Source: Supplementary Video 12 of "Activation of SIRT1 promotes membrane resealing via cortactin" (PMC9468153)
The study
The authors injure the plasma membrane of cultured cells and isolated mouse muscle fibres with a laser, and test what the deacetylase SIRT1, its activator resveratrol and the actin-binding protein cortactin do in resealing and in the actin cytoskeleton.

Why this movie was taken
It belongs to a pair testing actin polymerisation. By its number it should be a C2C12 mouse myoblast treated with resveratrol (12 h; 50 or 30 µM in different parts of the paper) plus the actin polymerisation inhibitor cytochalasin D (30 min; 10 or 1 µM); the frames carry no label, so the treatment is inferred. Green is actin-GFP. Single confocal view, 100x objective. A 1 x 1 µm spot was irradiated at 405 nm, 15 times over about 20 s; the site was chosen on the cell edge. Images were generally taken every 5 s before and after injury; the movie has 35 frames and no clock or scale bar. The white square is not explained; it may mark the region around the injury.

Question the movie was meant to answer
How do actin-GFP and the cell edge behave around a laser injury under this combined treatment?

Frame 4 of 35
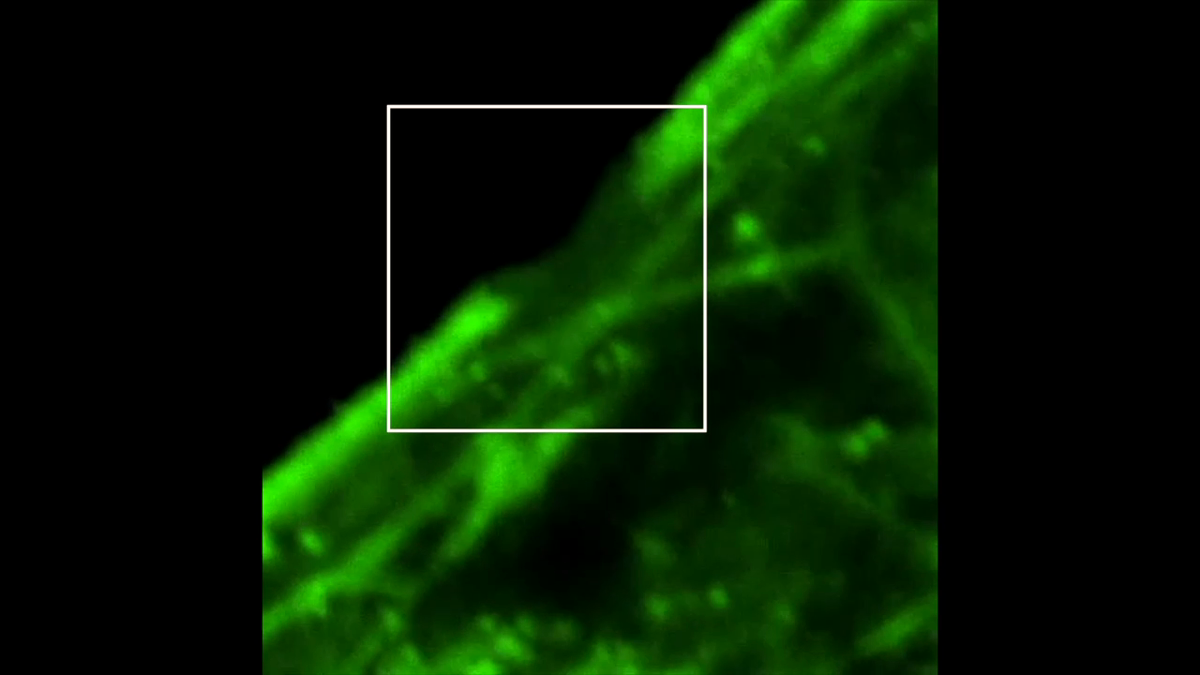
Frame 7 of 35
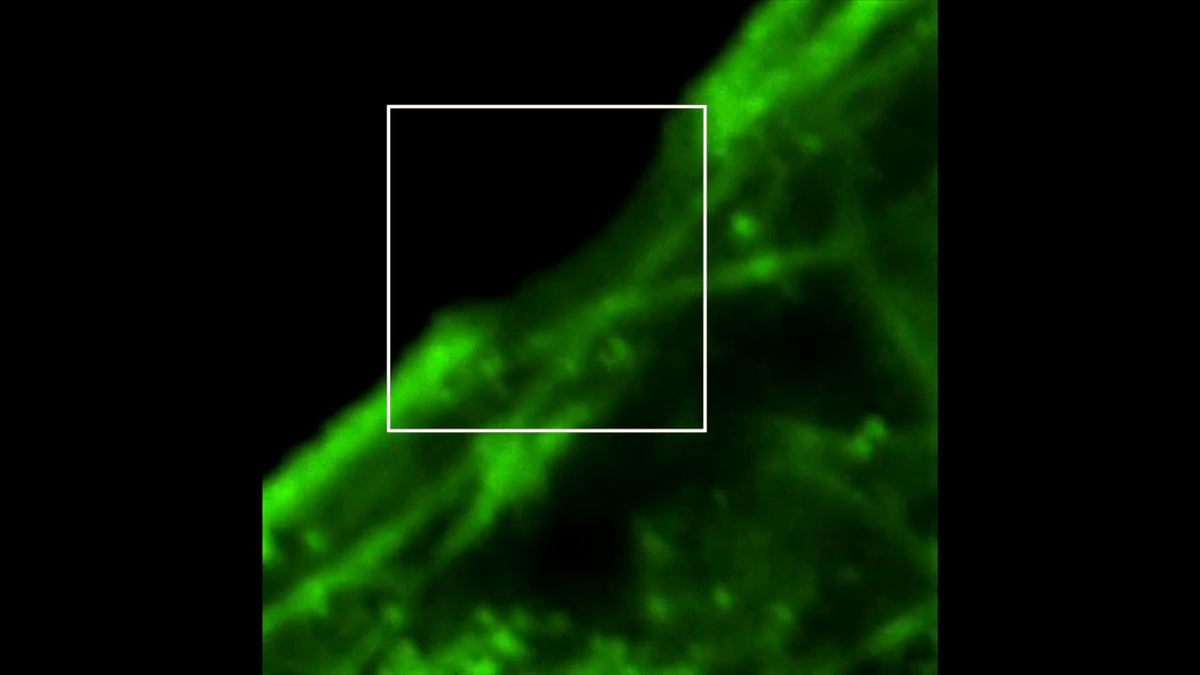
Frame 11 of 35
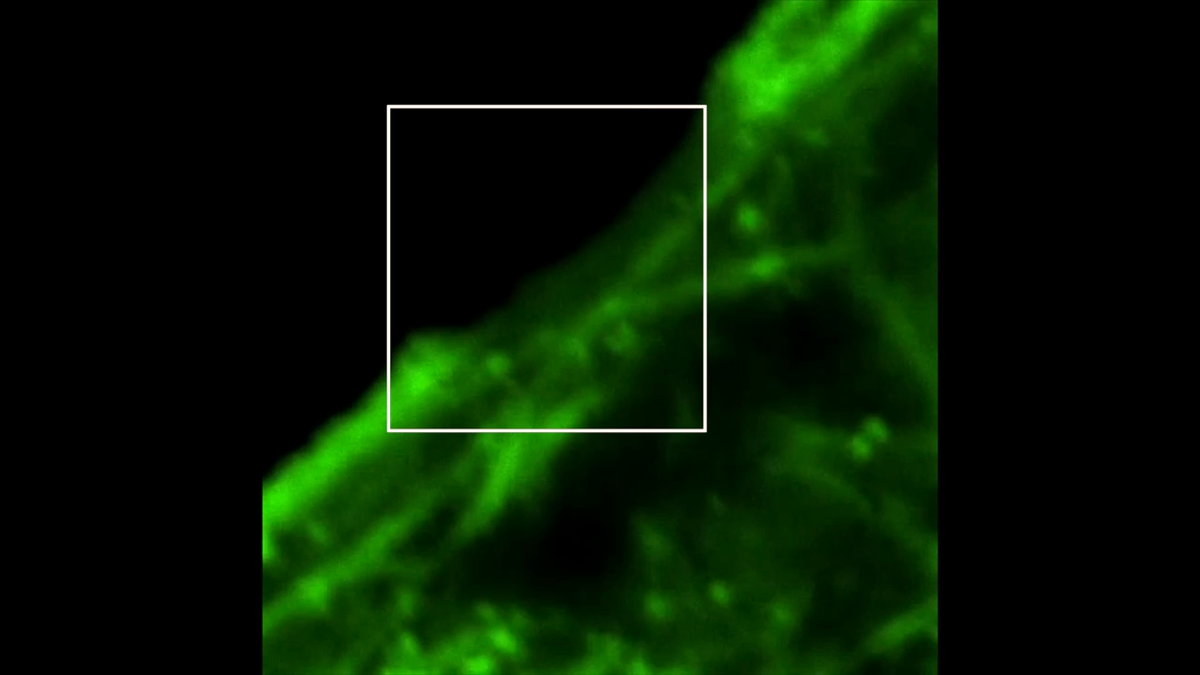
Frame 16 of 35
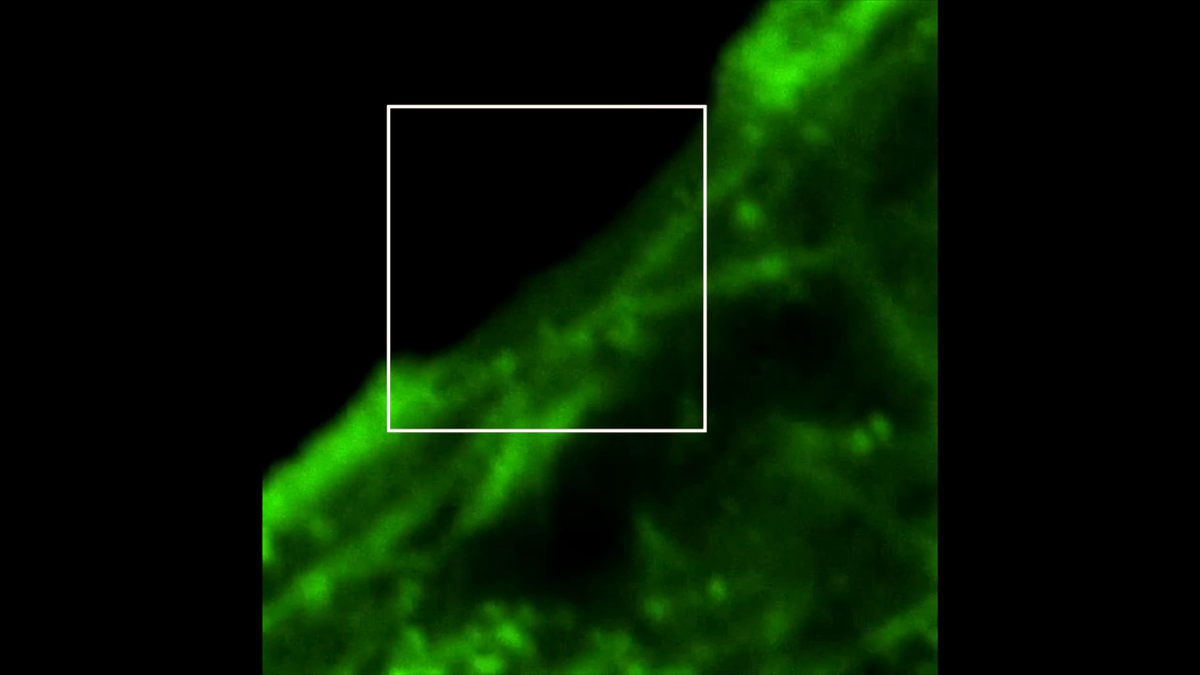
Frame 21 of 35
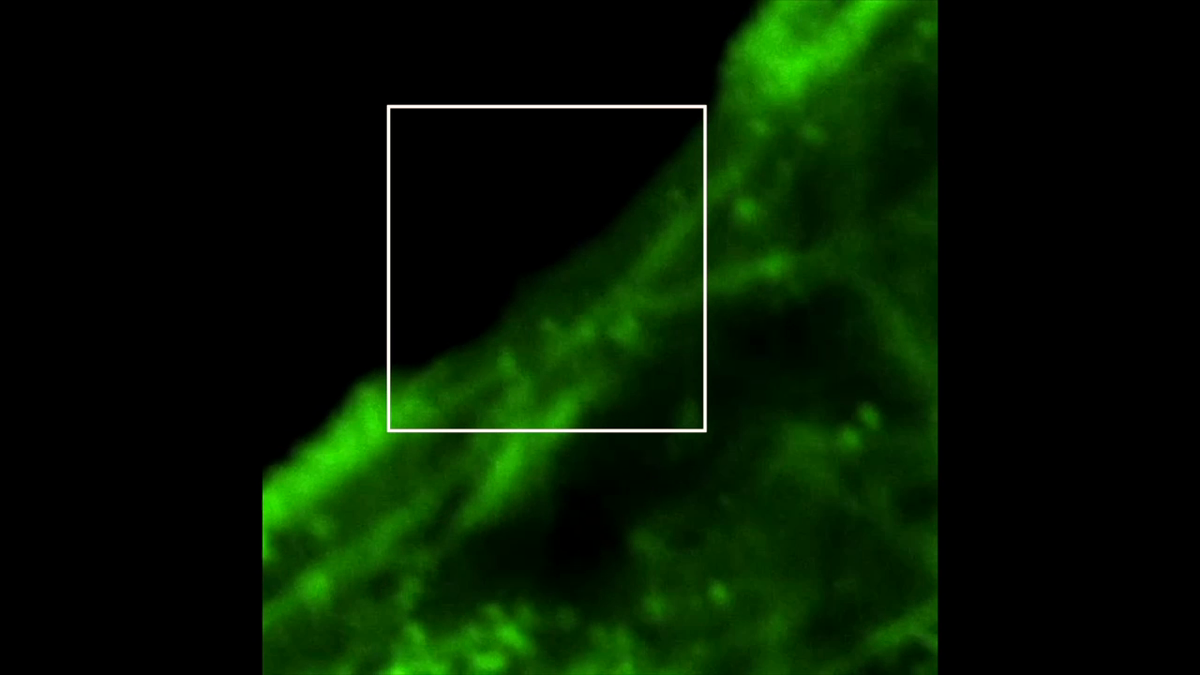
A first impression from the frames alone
The inner network seems to move with the upper stump and against the lower one, which could explain the unequal recoil. While the lower cable slides away from the wound, the punctum beside it drifts the opposite way, the deep node draws out into a streak pointing toward the upper arm, and a punctum under the upper arm moves up with it. The strand under the margin also runs into the base of the upper stump. One explanation covers these: the upper arm is crosslinked to the inner network, drags it and is braked by it, while the lower arm is poorly coupled and slips past. The notes treated these motions as separate. The displacements are small.

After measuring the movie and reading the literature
Inner actin shifts after a cortical cable cut
In one drug-treated muscle cell, after a laser cuts the actin cable at the edge, actin structures deeper in the cell creep the opposite way to the lower cable end, but the pattern does not fit their being pulled along by the upper cable end.

No test of cause could be run: the connecting strand was not cut, there is no height, myosin or traction record, and this is one cell with no repeat (0 of 5 other movies). What follows is movement only.

When the actin cable along this myoblast's edge is cut, its ends spring apart. The first reader proposed that the upper end drags deeper actin and is braked by it. Deeper movement is real: 7 of 7 landmarks on the lower and central side moved toward the upper arm by frame 16, four of them by more than 25 px (about half a micrometre), while the lower end slid away. Kymographs agree. An injected shift was recovered and one remote landmark stayed still, though another drifted 12 px.

The drag reading fails on place. None of 4 upper-side landmarks followed the upper stump; the punctum under that arm ended near zero along the cable and moved 12-17 px toward the free edge. At mid depth, displacement falls from 17 px at the lower end to 3-4 px under the upper arm, the reverse of a pull from above. A thin strip touching the upper stump does move with it, so local coupling is possible.

Timing is weaker evidence. While the upper stump moved 70 px (frames 3-6), three landmarks shifted slightly backward, though three others had begun moving forward. Inner velocity correlates with both stumps, up to 0.79 with the upper and 0.86 with the lower, so correlation cannot choose.

The recoil to be explained also differs. The ends are about equal at first; the upper one leads from frame 6 to about 20 (152 against 108 px at frame 12), then stops, and the lower overtakes by creeping. Late, two lower structures turn back toward the lower arm, but two others do not, and whole-cell movement contributes.

The simplest account, inferred, is that cutting one tensed cable redistributes load through the remaining strands. Contraction toward the wound, or a local height change around the step at frames 6-7, remain possible. The cytochalasin-only movie shows recoil with mixed inner movement; the untreated and resveratrol movies barely recoil.

The source paper shows this cell in Fig 3b but reports only absent actin accumulation and a 'disarranged' membrane; six supplement pages were not viewed. Drag by crosslinks on severed fibres is published in PMC4559901, and fibres in a viscoelastic network in PMC5477492. What is left is a small, unreplicated displacement map.

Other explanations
1) Proposed reading, upper arm crosslinked to the inner network, dragging it and braked by it, lower arm slipping (about 20%). For: inner movement is toward the upper arm; velocity correlates with the upper stump (r 0.52 at lag 0, 0.77, 0.65, 0.79, 0.79 at lags 1-4; lag 0 with the lower stump only 0.10); the upper arm plateaus by about frame 12-16; X, P8 and the lower strand already show +5 to +7 px by frame 6; the near-edge strip moves with the upper arm. Against: correlation with lower-stump retraction at lags 3-4 is as high (0.86, 0.84); from frame 3 to 6, while the upper stump moved 70 px, P1, P3 and P6 moved 3-5 px the other way; the mid-depth gradient is opposite to a pull from the upper arm; the upper arm recoils farther from frame 6 to 20. The decisive test, cutting the strand, was not done.
2) Active contraction or wound-directed flow (about 15%). For: P1, P3, P6, P8 and D have an outward component. Against: P5 moves inward and X, P2 slightly inward; no myosin or calcium signal.
3) Focus or height change, or local tilt (about 15%). For: step in whole-field difference at frames 6-7 and rise at 32-35, small flow step at 6-7 across much of the cell, and a brightness discontinuity in kymographs near frame 10. Against: F3 and J stay put while the left half moves; sharpness changes little (5.6 to 5.7). No z data.
4) Unequal arm architecture or anchorage alone explains the arms (upper thick and fanned, lower thin); inferred, compatible with the best explanation.

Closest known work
NEAREST, PMC4559901 (opened, passages): laser-cut stress fibres in U373 cells; both ends retract with a Kelvin-Voigt curve; removing the myosin head speeds retraction, read as loss of crosslinking drag; pinning along the fibre to other cytoskeleton is expected. Same: recoil and crosslinking drag. Differs: averages the two ends; no surrounding-network tracking in the passages read.
PMC5477492 (opened, passages): stress fibres as contractile elements in a passive viscoelastic network, 2D model. Differs: optogenetic contraction, not a cut cable.
PMC11347286 (opened, passages): review; cut fibres retract along their length, crosslinkers limit slippage; viscous resistance not measured directly in living cells to the authors' knowledge.
PMC7877910 (title and abstract only).
Two remembered papers were not returned by title searches and were not tested.
LEFT AS NEW: only the one-cell map of inner displacement against each arm.

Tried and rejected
Uniform drift (rejected because displacement differs across the cell; but only F3 of 3 far landmarks is fully still). Repeated frames (unchanged pixels 6-18% throughout; compression smoothing not excluded). Lagged correlation as proof of drive by either stump (decaying series correlate with both). Optical flow for sizes (smaller than NCC tracking for P8; the gradient in a check uses flow, so its shape, not its size, is relied on; NCC landmarks agree in shape). The other actin movies as a coupling test (not informative).

